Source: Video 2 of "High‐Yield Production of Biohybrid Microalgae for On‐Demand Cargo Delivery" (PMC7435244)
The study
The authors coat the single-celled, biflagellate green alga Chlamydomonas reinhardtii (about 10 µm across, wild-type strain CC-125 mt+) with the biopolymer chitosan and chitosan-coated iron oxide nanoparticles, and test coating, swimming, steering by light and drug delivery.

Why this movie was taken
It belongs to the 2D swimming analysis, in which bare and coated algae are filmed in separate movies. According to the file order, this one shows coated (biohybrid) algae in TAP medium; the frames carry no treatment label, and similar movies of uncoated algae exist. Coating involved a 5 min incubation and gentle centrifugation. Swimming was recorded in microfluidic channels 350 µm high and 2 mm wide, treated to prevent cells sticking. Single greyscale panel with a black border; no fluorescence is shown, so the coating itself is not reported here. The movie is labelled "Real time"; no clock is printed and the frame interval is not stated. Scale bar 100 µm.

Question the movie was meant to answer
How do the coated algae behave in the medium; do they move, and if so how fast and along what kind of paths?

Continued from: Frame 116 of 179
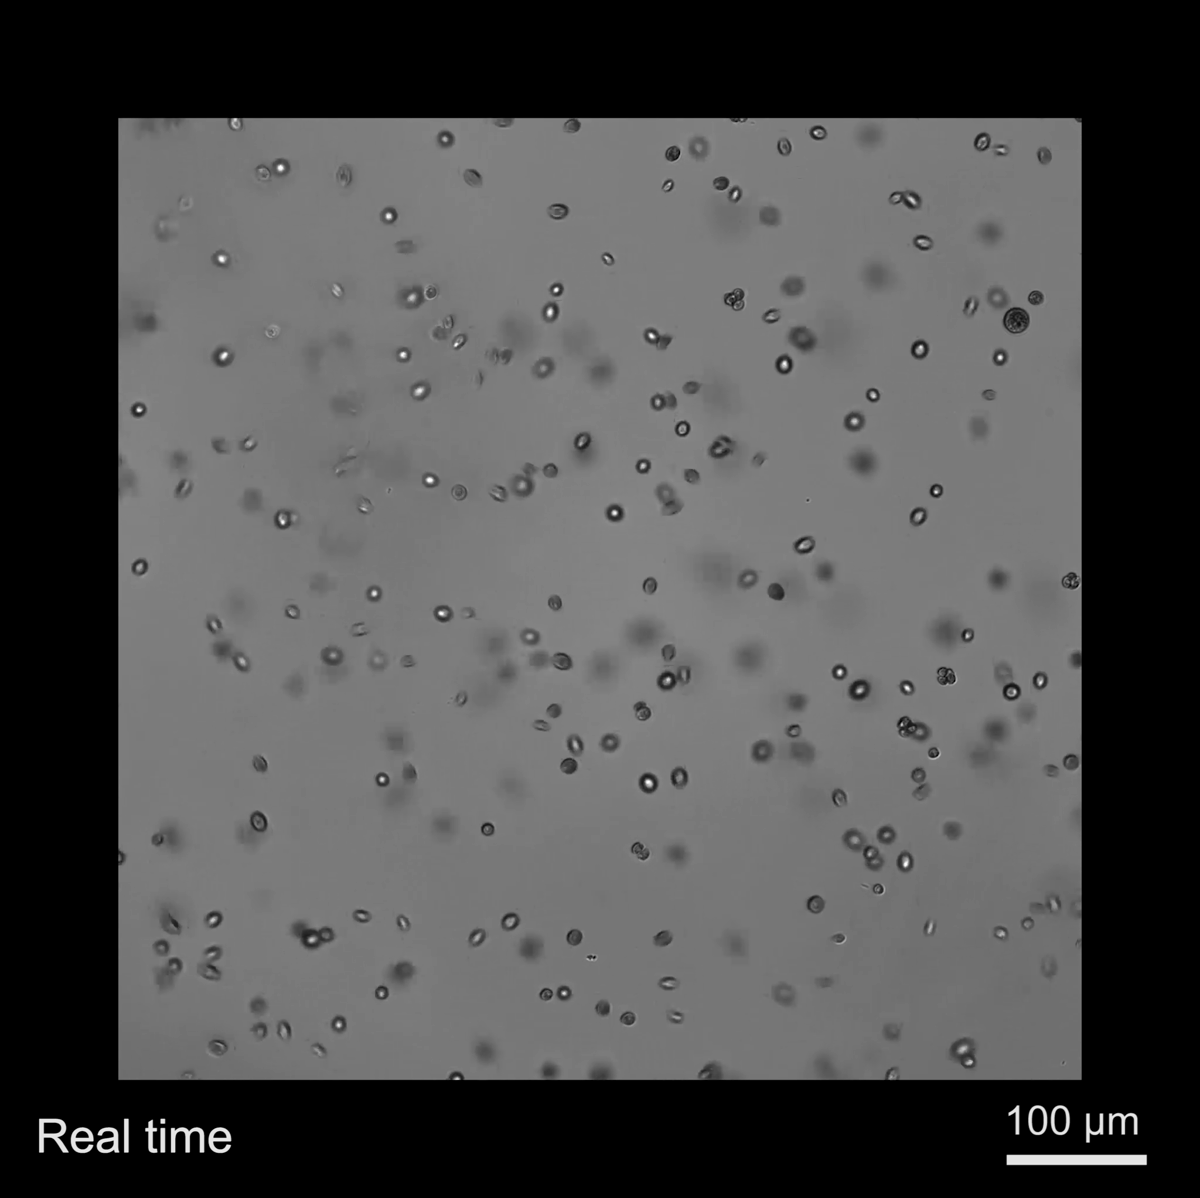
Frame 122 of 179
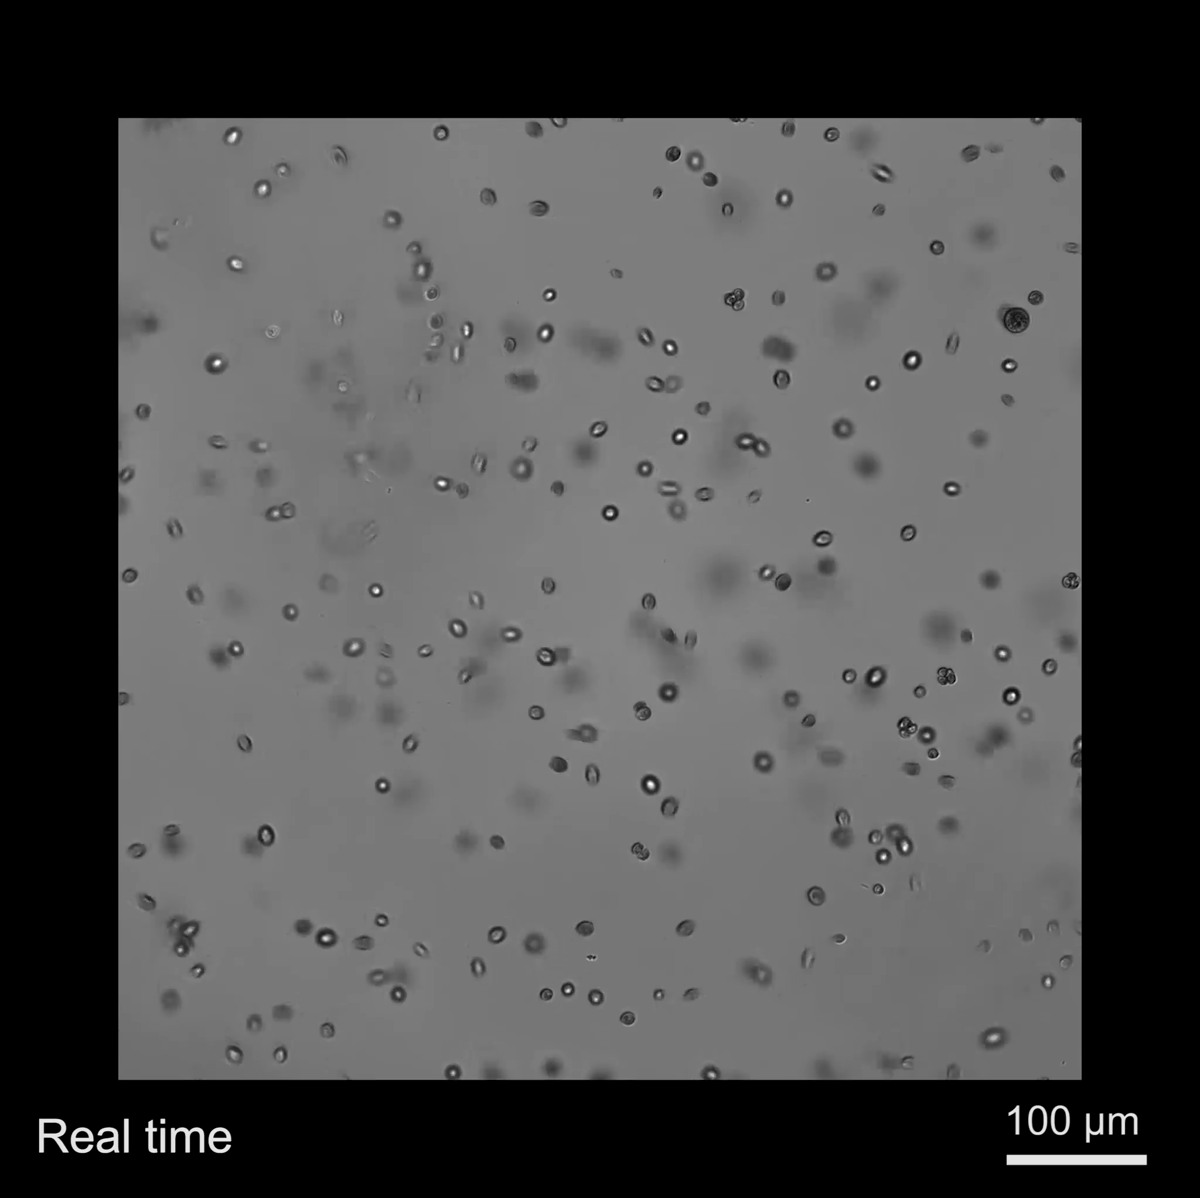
The flagella keep the cells moving, and a close pair earlier suspected of being linked separates. Of the cluster just below the centre, the two cells left about 13 µm apart are now about 40 µm apart, one having swum on about 26 µm while the other moved only about 8 µm. Any chitosan bridge there was absent or too weak to resist flagellar pull.

Above centre, another close pair opens from near overlap to about 20 µm. A second pair there, about 8 µm apart, crosses through full overlap and is only about 13 µm apart at the end, one cell sharp and the other blurred, so they probably pass at different depths. The better candidate for adhesion is now the pair that had just closed nearby: both cells stay equally sharp, so they probably share a depth, and advance roughly 20 µm as a unit, about 13 µm between centres, while their joining line tilts. A link or parallel paths could each do this; later separation would favour the latter.

Frames 119 and 120 repeat one image. The groups of four and the large cell stay put.

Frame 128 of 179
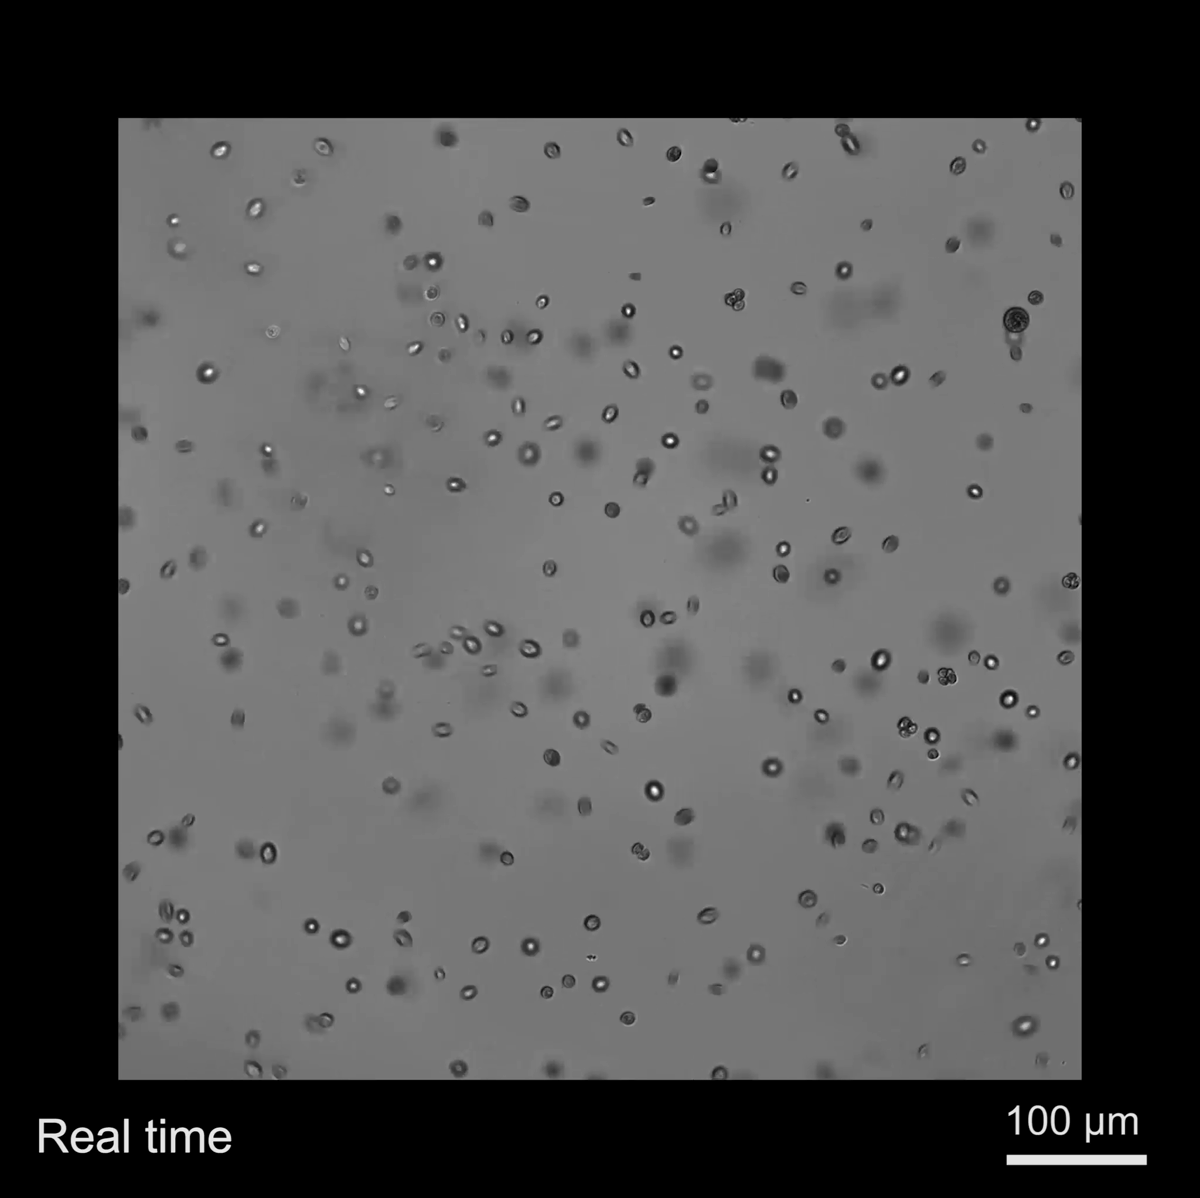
Flagellar pull keeps taking neighbours apart, but the adhesion candidate above centre has not separated. Its two cells stay equally sharp, move about 18 µm together, and their joining line swings steadily by roughly 70°. The gap widens only slightly, to about 15 µm, but their long axes end almost at right angles. A rigid link therefore seems unlikely; a flexible chitosan bridge or two curved paths beginning to diverge would both fit.

Just above and to the left, another pair swims in opposite directions, opening from about 13 to 50 µm in even steps. One cell is blurred, so they probably crossed at different depths and test stickiness weakly. Nearer the centre, two swimmers close head-on from about 36 to 10 µm and have just slipped past each other, while one swings its long axis upright. Uneven flagellar pull, body rolling or flow from its neighbour could turn it.

The groups of four and the large cell stay put.

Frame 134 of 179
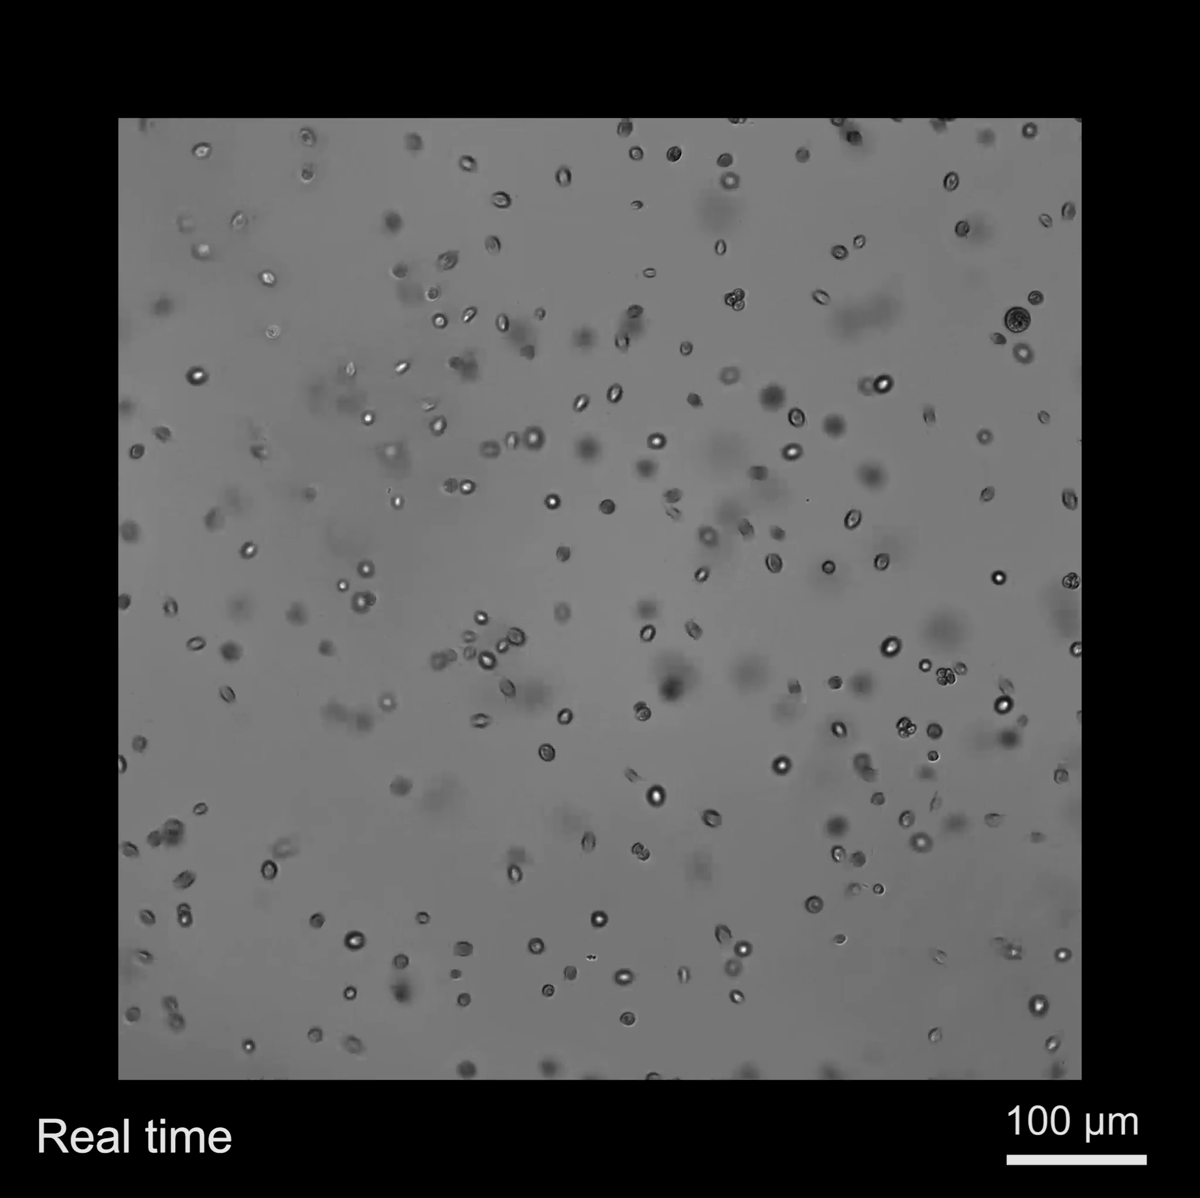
Flagellar pull has now parted the strongest remaining adhesion candidate, which weakens the case for a lasting chitosan bridge. The two cells above centre, about 15 µm apart at the last note, have opened to about 28 µm. One swims steadily on, while the other turns round in outline and barely advances before streaking away. It probably tilted into the channel's depth and back, so two curved paths explain the pair's earlier swing better than a link.

The two swimmers that had just slipped past each other nearer the centre open from about 10 to over 50 µm, so meeting slowed neither. The faster covers roughly 33 µm in four visible moves, near the earlier 8 µm pace; two frame steps repeat an image.

Left of centre, several cells now crowd together, but they keep different headings, which suggests crossing traffic rather than a forming clump. The groups of four and the large cell stay put, as does a small round cell beside the latter.

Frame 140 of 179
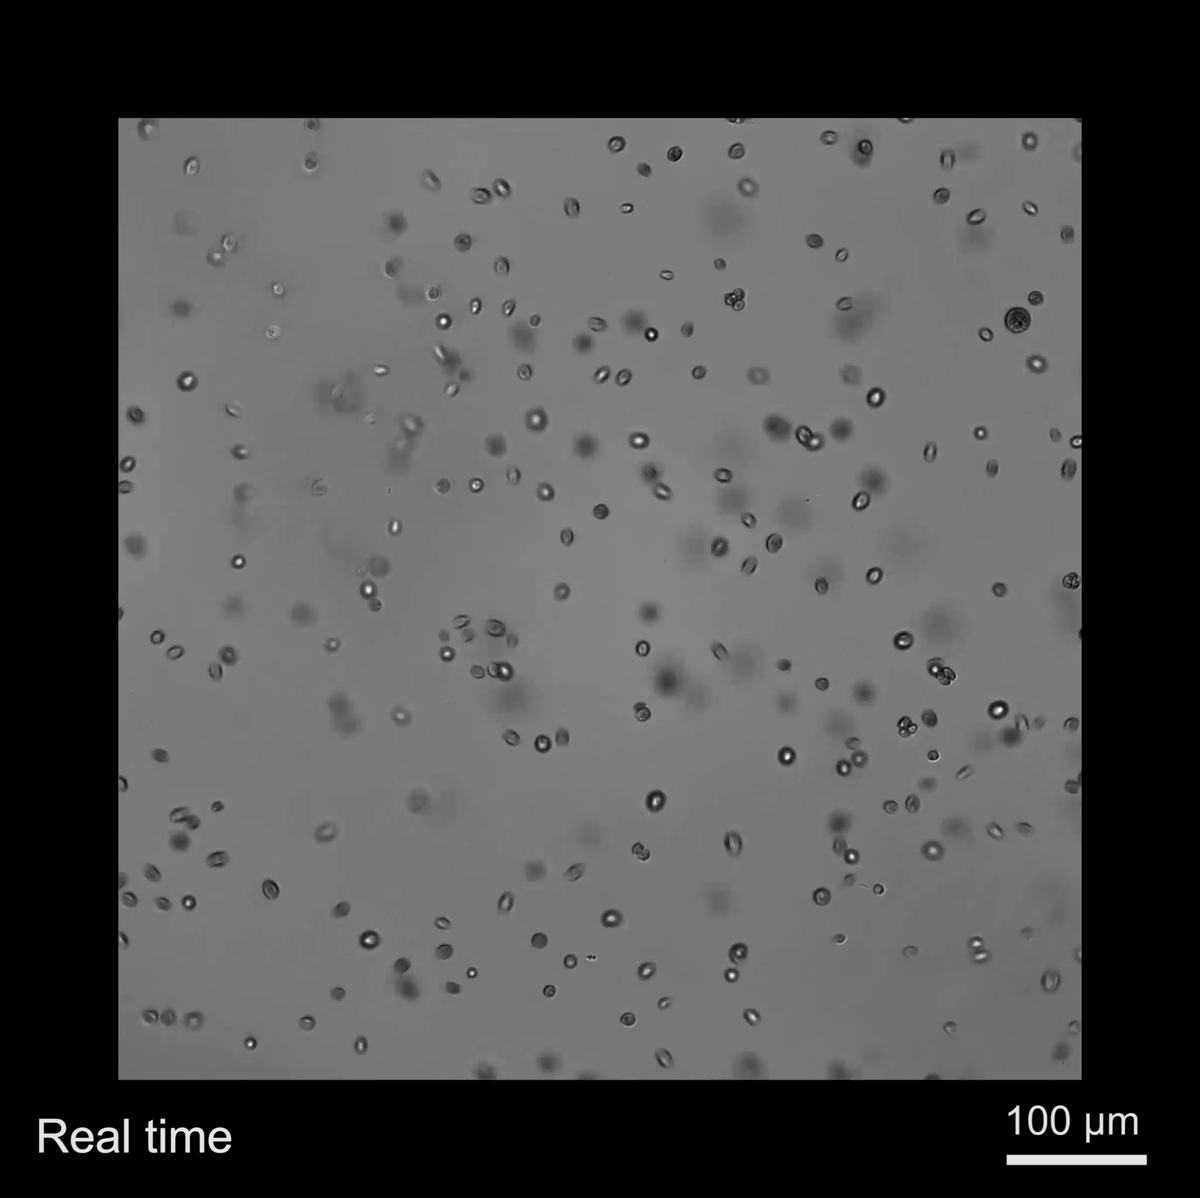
Flagellar propulsion continues, and swimmers now turn one of the groups of four without breaking it up. As a swimmer skirts the upper group right of centre and a bright cell reaches its opposite edge, the group swings about 30° in place while its members keep their arrangement. Contact, or flow driven by the flagella, probably turned it. Its cells are therefore held to one another, as expected of daughters sharing a mother wall, but only loosely to the channel surface.

The crowd left of centre has neither merged nor emptied, and its cells move through one another. The largest oval and a smaller neighbour slide past each other in opposite directions, while another cell swims about 16 µm to overlap a bright one. This supports crossing traffic over a chitosan-bound clump, though that last contact is unresolved.

A better test of stickiness begins right of centre, where two cells, both fairly sharp, close from about 25 to 9 µm and now overlap. Elsewhere, two cells above centre part from about 23 to 40 µm, and a blurred and a sharper cell merge in outline, probably at different depths.

Between these, a small round cell that had barely moved becomes oval and takes steps of about 6-7 µm, so it probably tilted out of end-on swimming. The other groups and the large cell stay put.

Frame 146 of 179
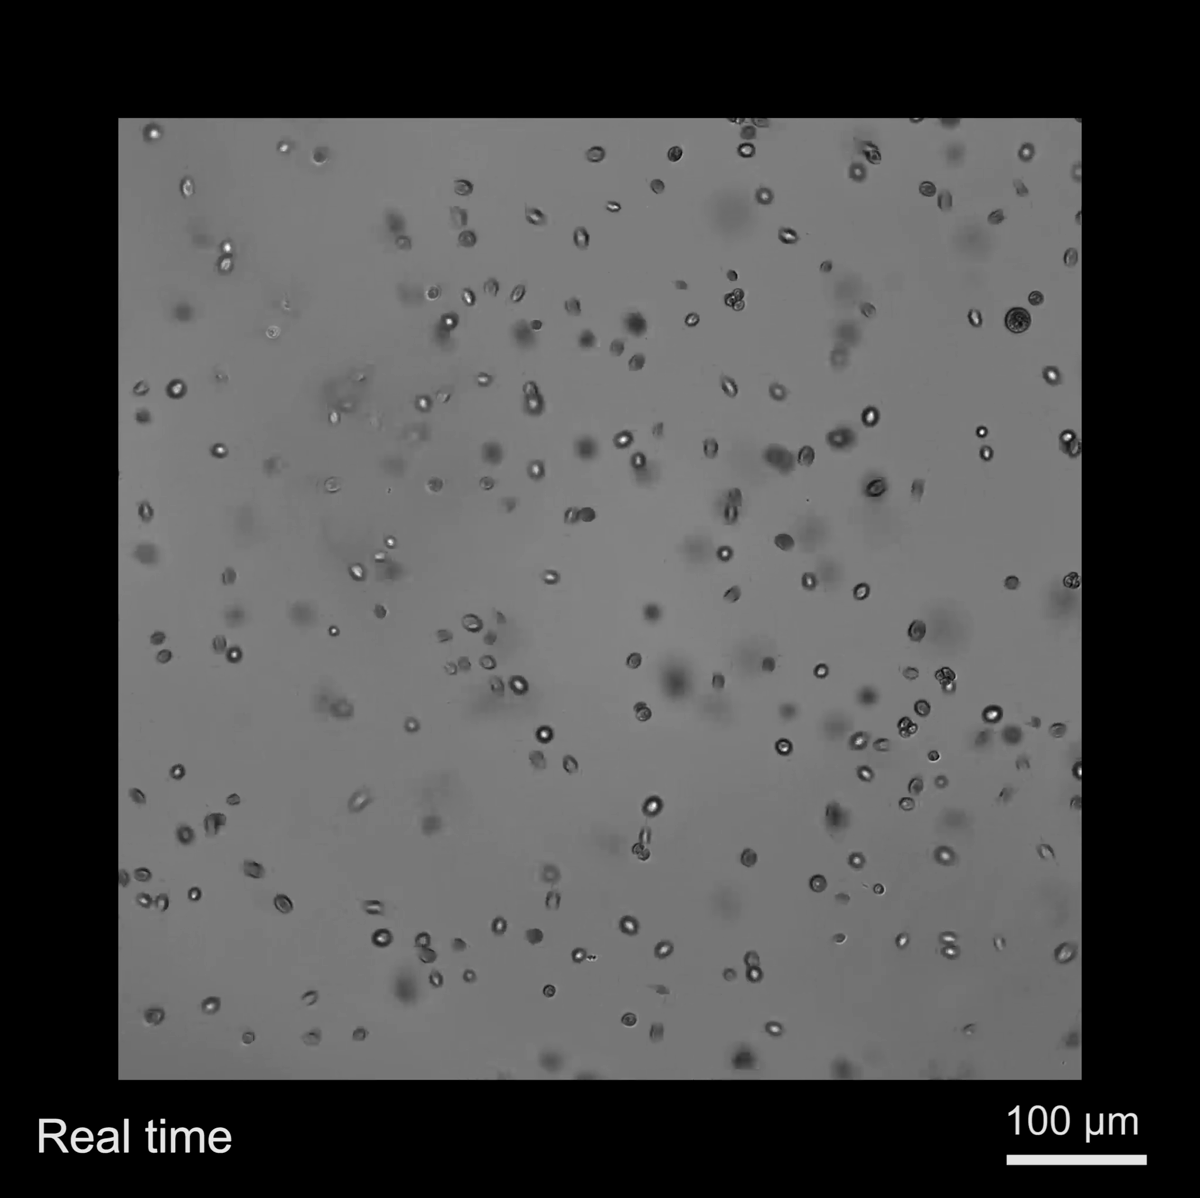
Flagellar pull again ends the best test of stickiness. The two fairly sharp cells overlapping right of centre swim apart to about 28 µm, the gap widening at each visible move, so any chitosan bond between them was absent or too weak to hold. The contact left open in the crowd left of centre also loosens, from about 7 to 15 µm, as its cells keep sliding past one another.

Nearer the centre, a swimmer passes over a slow round cell and ends about 28 µm beyond it, closing on another swimmer from about 32 to 11 µm; that meeting is unresolved. Above centre, two cells advance 15-20 µm side by side, 12-18 µm apart, which parallel paths explain as well as a link.

A nearby oval cell turns almost 90° over about 24 µm at an even 6-7 µm per move, its axis swinging upright, again steering without slowing. Two frame steps repeat an image.

The bright cell slides across the turned group of four and emerges at its opposite edge. The group keeps its new orientation and its members stay together, so the swimmer neither stuck to it nor pulled a cell away. The other groups and the large cell stay put.

